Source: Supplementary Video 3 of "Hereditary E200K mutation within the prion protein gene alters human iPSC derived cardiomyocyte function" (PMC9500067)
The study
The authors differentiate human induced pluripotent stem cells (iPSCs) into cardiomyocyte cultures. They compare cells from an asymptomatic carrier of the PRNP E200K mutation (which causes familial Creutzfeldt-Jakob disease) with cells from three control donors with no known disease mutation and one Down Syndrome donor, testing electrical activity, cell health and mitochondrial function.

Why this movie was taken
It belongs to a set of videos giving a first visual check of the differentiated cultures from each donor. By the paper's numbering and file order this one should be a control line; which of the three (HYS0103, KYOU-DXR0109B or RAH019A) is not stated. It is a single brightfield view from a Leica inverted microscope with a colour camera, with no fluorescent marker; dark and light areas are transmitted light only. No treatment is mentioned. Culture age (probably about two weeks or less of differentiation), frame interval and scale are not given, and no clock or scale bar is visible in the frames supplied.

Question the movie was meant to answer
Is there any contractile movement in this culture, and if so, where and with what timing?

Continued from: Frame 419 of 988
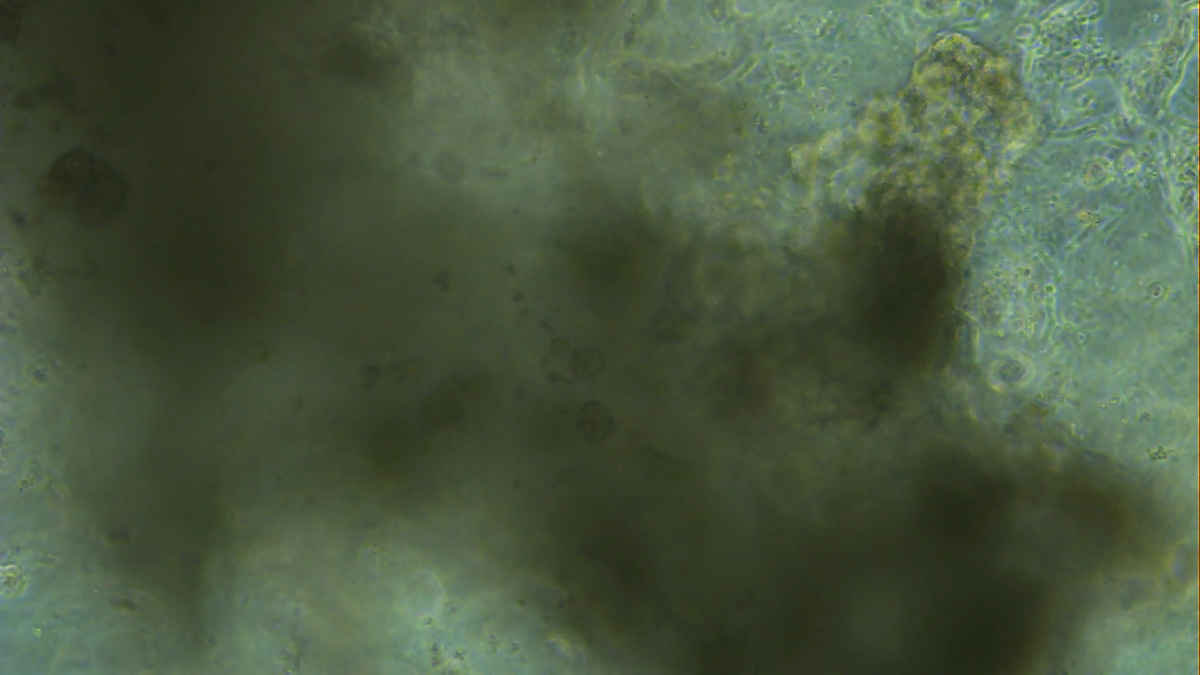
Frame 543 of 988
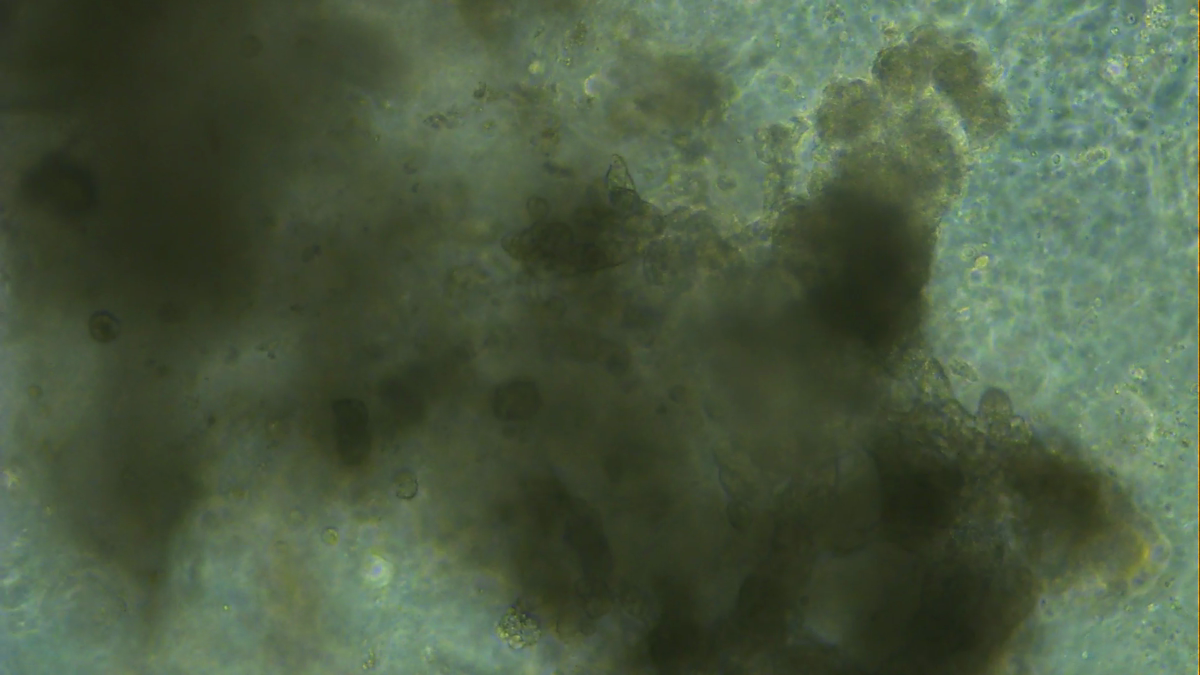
The aggregate beats five more times, near frames 433, 458, 483, 508 and 533, as the focus rises into its upper layers. In each the thick mass leans and the arm dips toward the lobe while the lobe draws back; between beats, as at 440, 502 and 543, the mass stands upright. Every interval stays close to 25 frames and none is skipped, which supports a single stable pacemaking source for this movement.

Higher up, the arm resolves into rounded clumps, and fine strands span the notch between mass and lobe. These are probably cell processes or matrix that could carry force between them.

By 543 the mass, arm and lobe have all shifted the same way since 522, with the large aggregate following less. Small loose bodies above the dish shift with them, but the cells attached to the dish do not, so the microscope has not moved. This is the slower shared displacement again, after similar ones near 452 and 496. It moves the tissue almost as one piece, with the mass upright, unlike the bending of each beat, so a separate pull on the raised layer is likelier than lasting shortening.

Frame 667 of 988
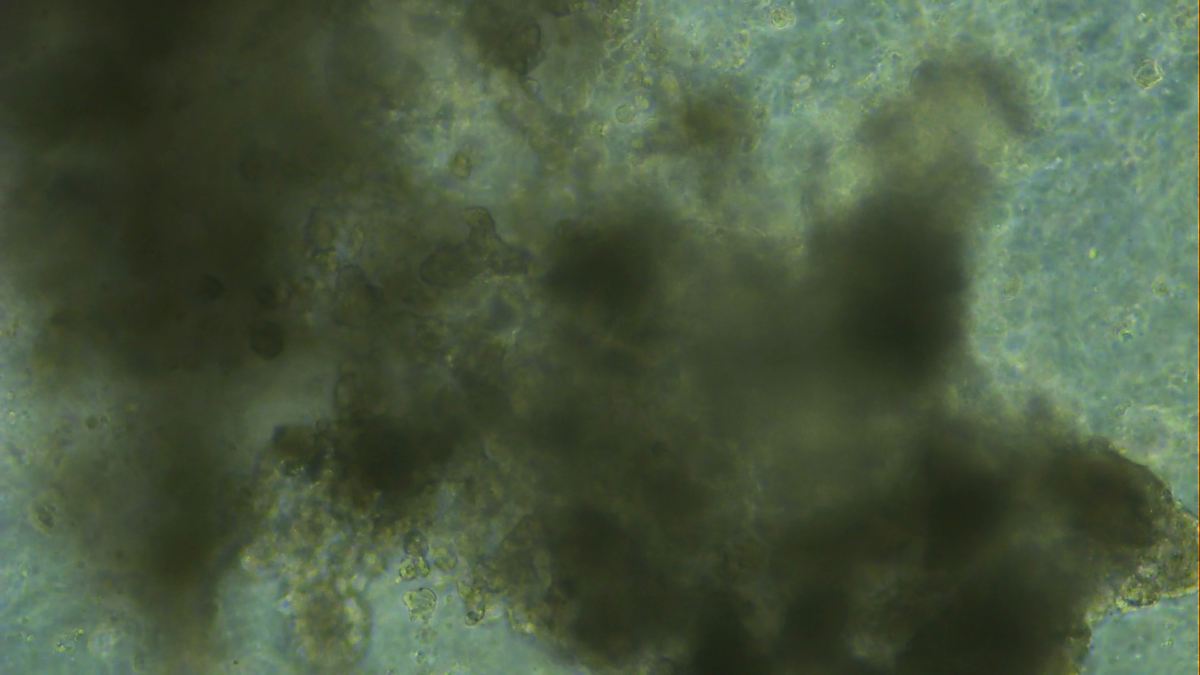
The aggregate contracts and recovers five times, near frames 558, 583, 608, 633 and 658. In each the thick mass leans as the arm dips and the lobe draws back toward it; the mass is upright in between, as at 564, 626 and 667. With every beat present and about 25 frames apart, the rhythm is steady, as expected if one pacemaking region drives a coupled cluster.

Strength alternates again: the beats at 583 and 633 pull the tissue clearly further than those at 558, 608 and 658. The slower shared displacement falls near 588 and 632, close to both strong beats, so two rhythms of different length moving in and out of step probably explain it. Alternating calcium release within the cells is another possibility; in other human stem-cell-derived cardiomyocytes, under adrenergic stimulation in culture, strong and weak contractions alternate beat by beat together with calcium [PMC11666346], but nothing here reports calcium.

Between beats the focus moves away from the arm, which blurs, toward the lobe's margin and the rounded, clustered cells along the aggregate's lower border. The attached cells on the dish stay in place, so the tissue's changing position is its own movement.

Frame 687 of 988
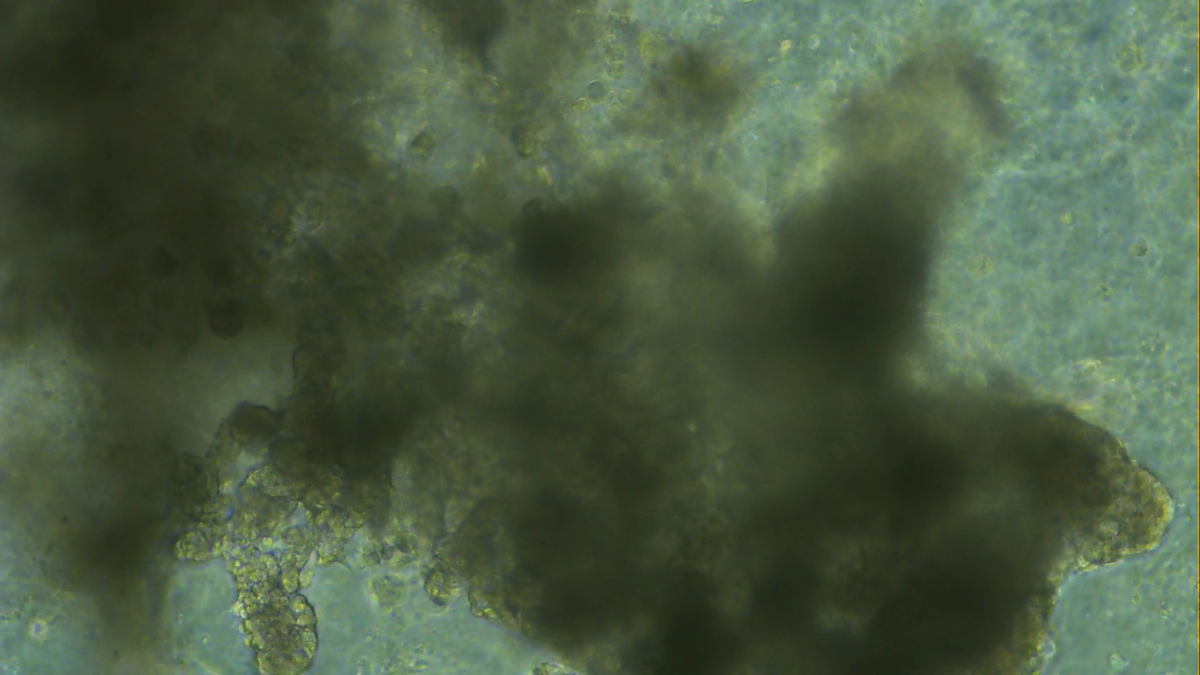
The aggregate fires another beat, on time for its 25-frame rhythm. Mass and lobe stay extended to about frame 677. By 680 the mass leans over and the lobe withdraws abruptly; the turn falls near 683–684, and by 687 the mass is nearly upright again. Fast shortening, a brief hold and then release fit calcium release followed by its removal.

The peak lies 11 beats of 25 frames after the one at 409–410, and every beat between was present.

The finger of rounded, tightly packed cells on the lower border also draws in, so the movement reaches that far, though those cells may be carried passively. As the mass straightens, the lobe recovers only a little and the mass and arm are displaced further back, with loose bodies above the dish moving along. The attached cells beneath do not shift, so this is the raised tissue being held back and not field motion. The slower shared displacement, arriving just after the beat, would keep the lobe short while the lean itself relaxes.

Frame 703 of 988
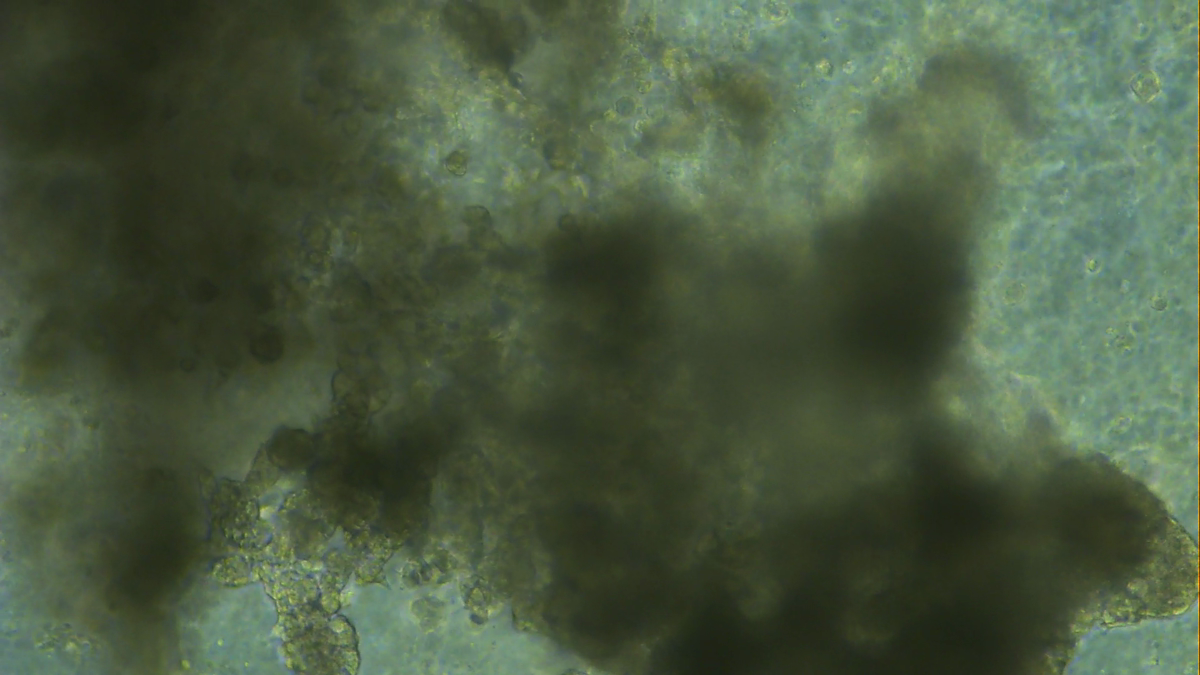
The aggregate finishes the recovery begun after the beat near 684. The thick mass has straightened by about 692–695, but it, the arm and the lobe are still drawn back at 691; they then move outward together, and the lobe's tip meets the field edge by about 701–703. The attached cells on the dish stay still, so this late outward movement is tissue returning and not drift. It fits release of the slower shared displacement, after the beat's own relaxation by calcium removal and elastic recoil.

The parts do not recover together. At 692–698 the finger of rounded cells on the lower border sits higher and blurs, while the lobe has begun to extend; the finger drops back and sharpens by 700. It may be a loosely attached end tilting as tension redistributes, though focus changes could contribute.

Cells in the notch become clearer by 703, possibly the first withdrawal of the lobe. The mass is still upright, so no new beat is established; the 25-frame cycle predicts the next peak near 709.

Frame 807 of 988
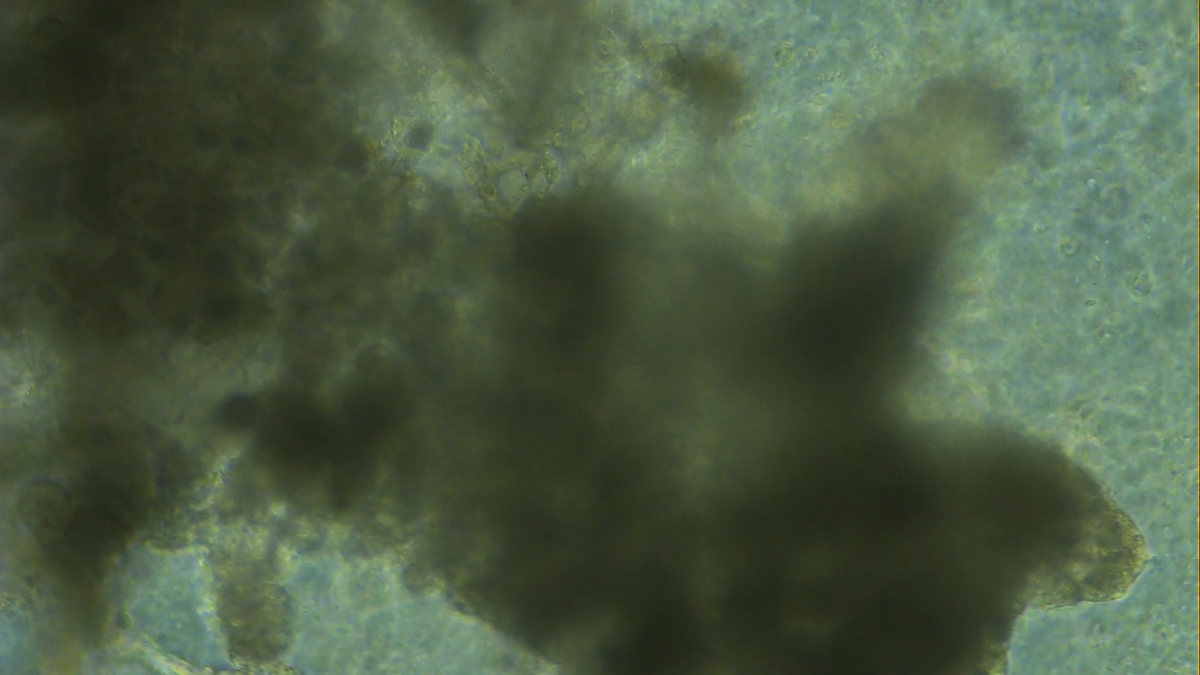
The aggregate keeps its rhythm, contracting near frames 709, 734, 759 and 784 and almost fully contracted again by 807. The samples catch these beats at different stages: the mass is still slightly tilted at 738 as one ends, is beginning to lean at 755 as the lobe withdraws, and is mostly upright at 790 after another. At 720 and 772 it is upright between beats. At 807 it leans strongly as the arm dips toward the lobe. No beat is missing, so a stable pacemaking source remains the best explanation.

By 807 the finger of rounded cells and the far clump beside it are drawn the same way as the lobe and slightly further, again suggesting a pull from beyond the view. The attached dish cells stay still. This beat moves the tissue further than the previous four and comes with the slower shared displacement, as earlier strong beats did.

The finger blurs at 755 and 807 and is sharp when fully relaxed, so it probably tilts, though refocusing may contribute.

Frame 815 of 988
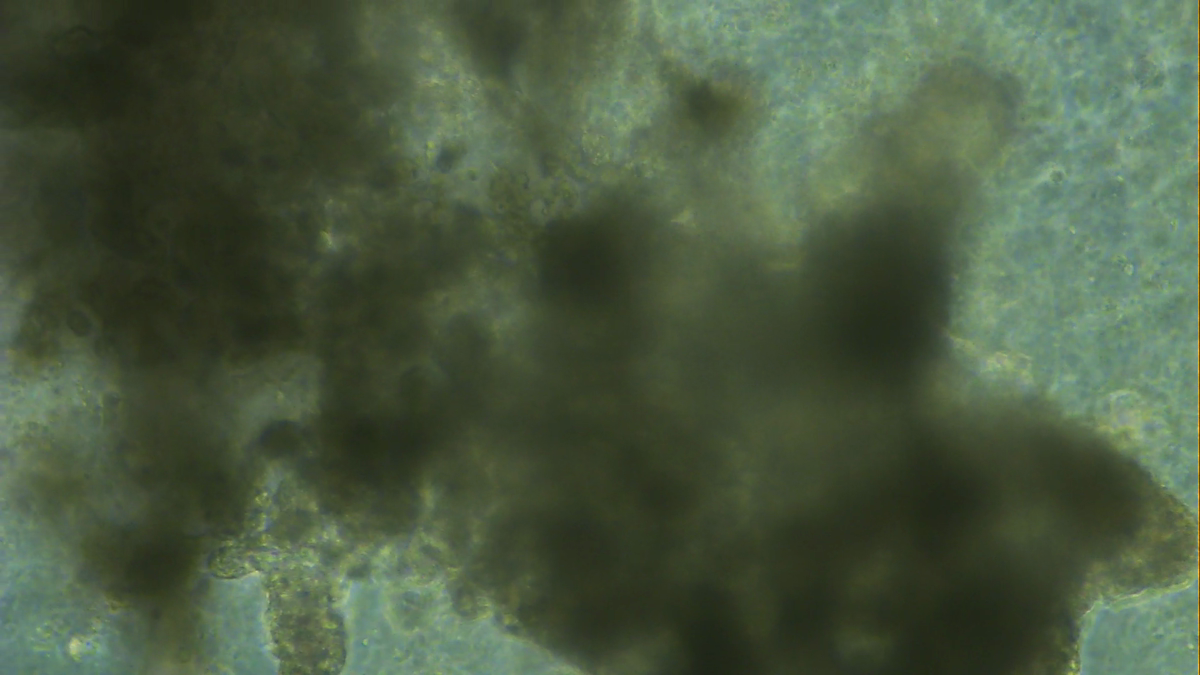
The aggregate passes its contraction peak and relaxes. The lobe is drawn back slightly further at frame 808. By 811 the thick mass has begun to straighten and the lobe is just turning back, then most of the re-extension occurs by 815, when its tip meets the field edge. Falling calcium, cross-bridge release and elastic recoil would explain this.

The finger of rounded cells and the far clump recoil about as far as the lobe, the large aggregate about half as far, while the arm hardly moves, again fitting release of a pull from beyond the view. Cells in the notch and loose bodies above the dish shift the same way, probably carried by the tissue. The fastest step, from 811 to 812, belongs to the tissue, because the attached dish cells hold still through it; recoil is therefore abrupt once it begins.

A peak near 809 lies 16 beats of 25 frames after 409–410, with none skipped. The finger is sharper at 808 than at 807 despite being more withdrawn, which weakens my inference that it tilts with each contraction; refocusing is likelier.

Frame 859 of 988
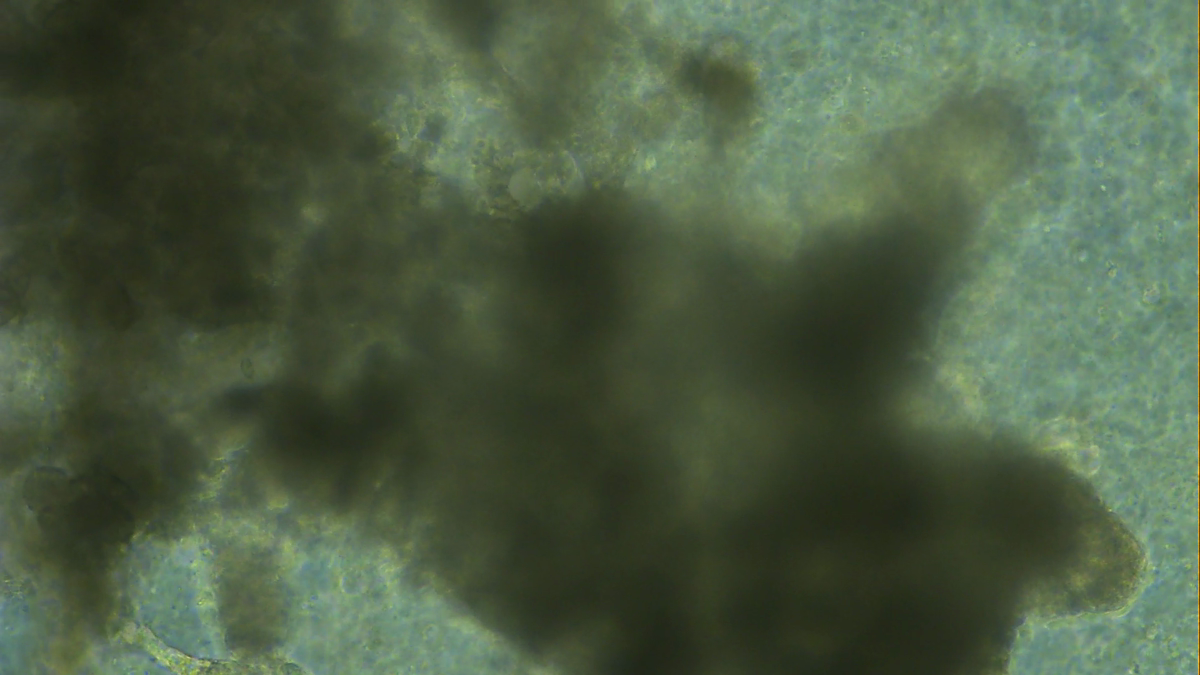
The aggregate relaxes fully, then contracts twice more, near frames 834 and 859, so spontaneous beating continues on the 25-frame cycle. Thick mass and lobe stay extended at frames 822 and 830, are just past their peak at 837, extend again at 844, and are drawn in more strongly by 859. The beat near 834 is on time but weaker than those at 809 and 859. Strong and weak beats are alternating once more, and the slower shared displacement falls close to both strong ones.

At 859 the lobe, finger and far clump have all shifted away from the field edge while the arm dips the other way, which stage motion cannot produce. The rounded cells in the notch move with the lobe, so they are probably tethered to it.

In both cycles the finger blurs, and the far clump's rounded margin appears, at 830 and 852, before the mass leans. This recurrence revives the tilting I played down at 815, and may mean that far tissue moves first, although focus changes remain possible.

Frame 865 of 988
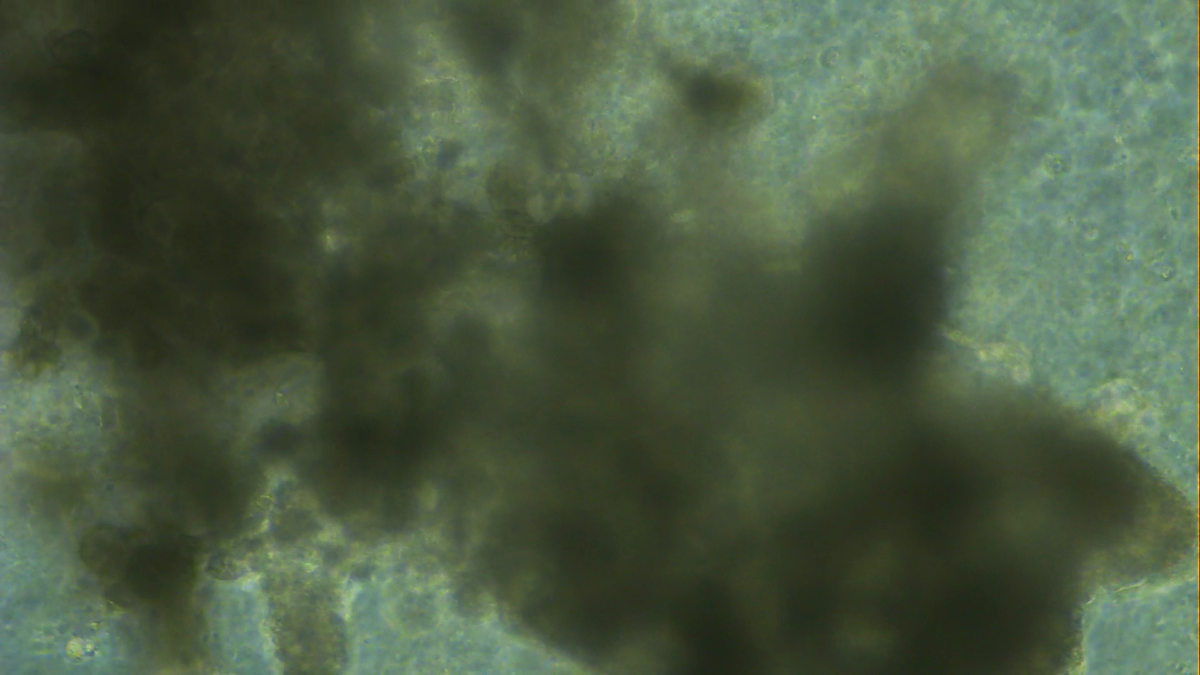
The aggregate has passed its peak and is relaxing: by frame 860 the lobe is already lengthening, and it reaches the field edge by 864 as the thick mass straightens. This fits calcium removal freeing cross-bridges while stretched tissue recoils. With the turn near 859, the two cycles since 809 last about 25 frames each, as expected from a stable pacemaking source. The lobe advances at a fairly even pace rather than slowing, so recoil is probably unfinished.

The recoil is a swing as well as a lengthening. The far clump and finger move downward and toward the mass, the lobe and notch cells move outward and up, and the arm's tip moves up and slightly back, while the small isolated clump beyond them barely shifts. The attached dish cells do not move and stage translation cannot produce these differing directions; the raised tissue probably pivots about a firmer attachment on that side.

The far clump's rounded margin remains visible from contraction into relaxation, so its appearance alone does not show that far tissue moves first, as I suggested at 859.

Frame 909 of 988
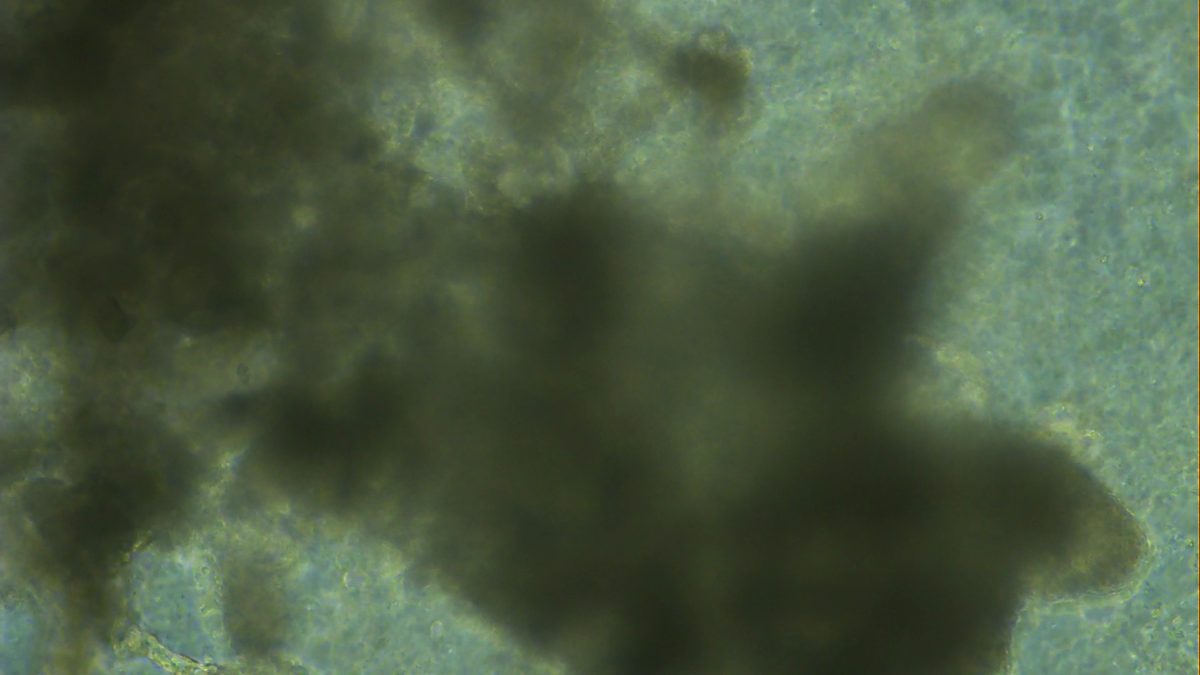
The aggregate completes one more beat near frame 885 and is close to the peak of another by 909, keeping its 25-frame spacing. Extended at frame 880, the thick mass leans at 887 while the lobe draws back; both recover by 894, then withdraw much further by 909. The shallow-then-strong pair seen at 834 and 859 therefore repeats, and it is a real difference in strength: the far clump travels about half as far again in the second beat. The slower shared displacement comes again near 908, so it probably adds to the stronger beat.

The far clump and finger are already shifting away from the lobe at 880 and 902, while the mass is still upright and the small isolated clump does not follow them. This lead supports the far-first order I set aside at 865, now from movement rather than focus. Over the cycles so far, the far side has begun to withdraw about ten frames before the peak, a few frames ahead of the mass. Contraction may start there or beyond the view. Electrical conduction is usually fast, so the delay is probably mechanical, with slack or compliant tissue taken up before the mass bends.

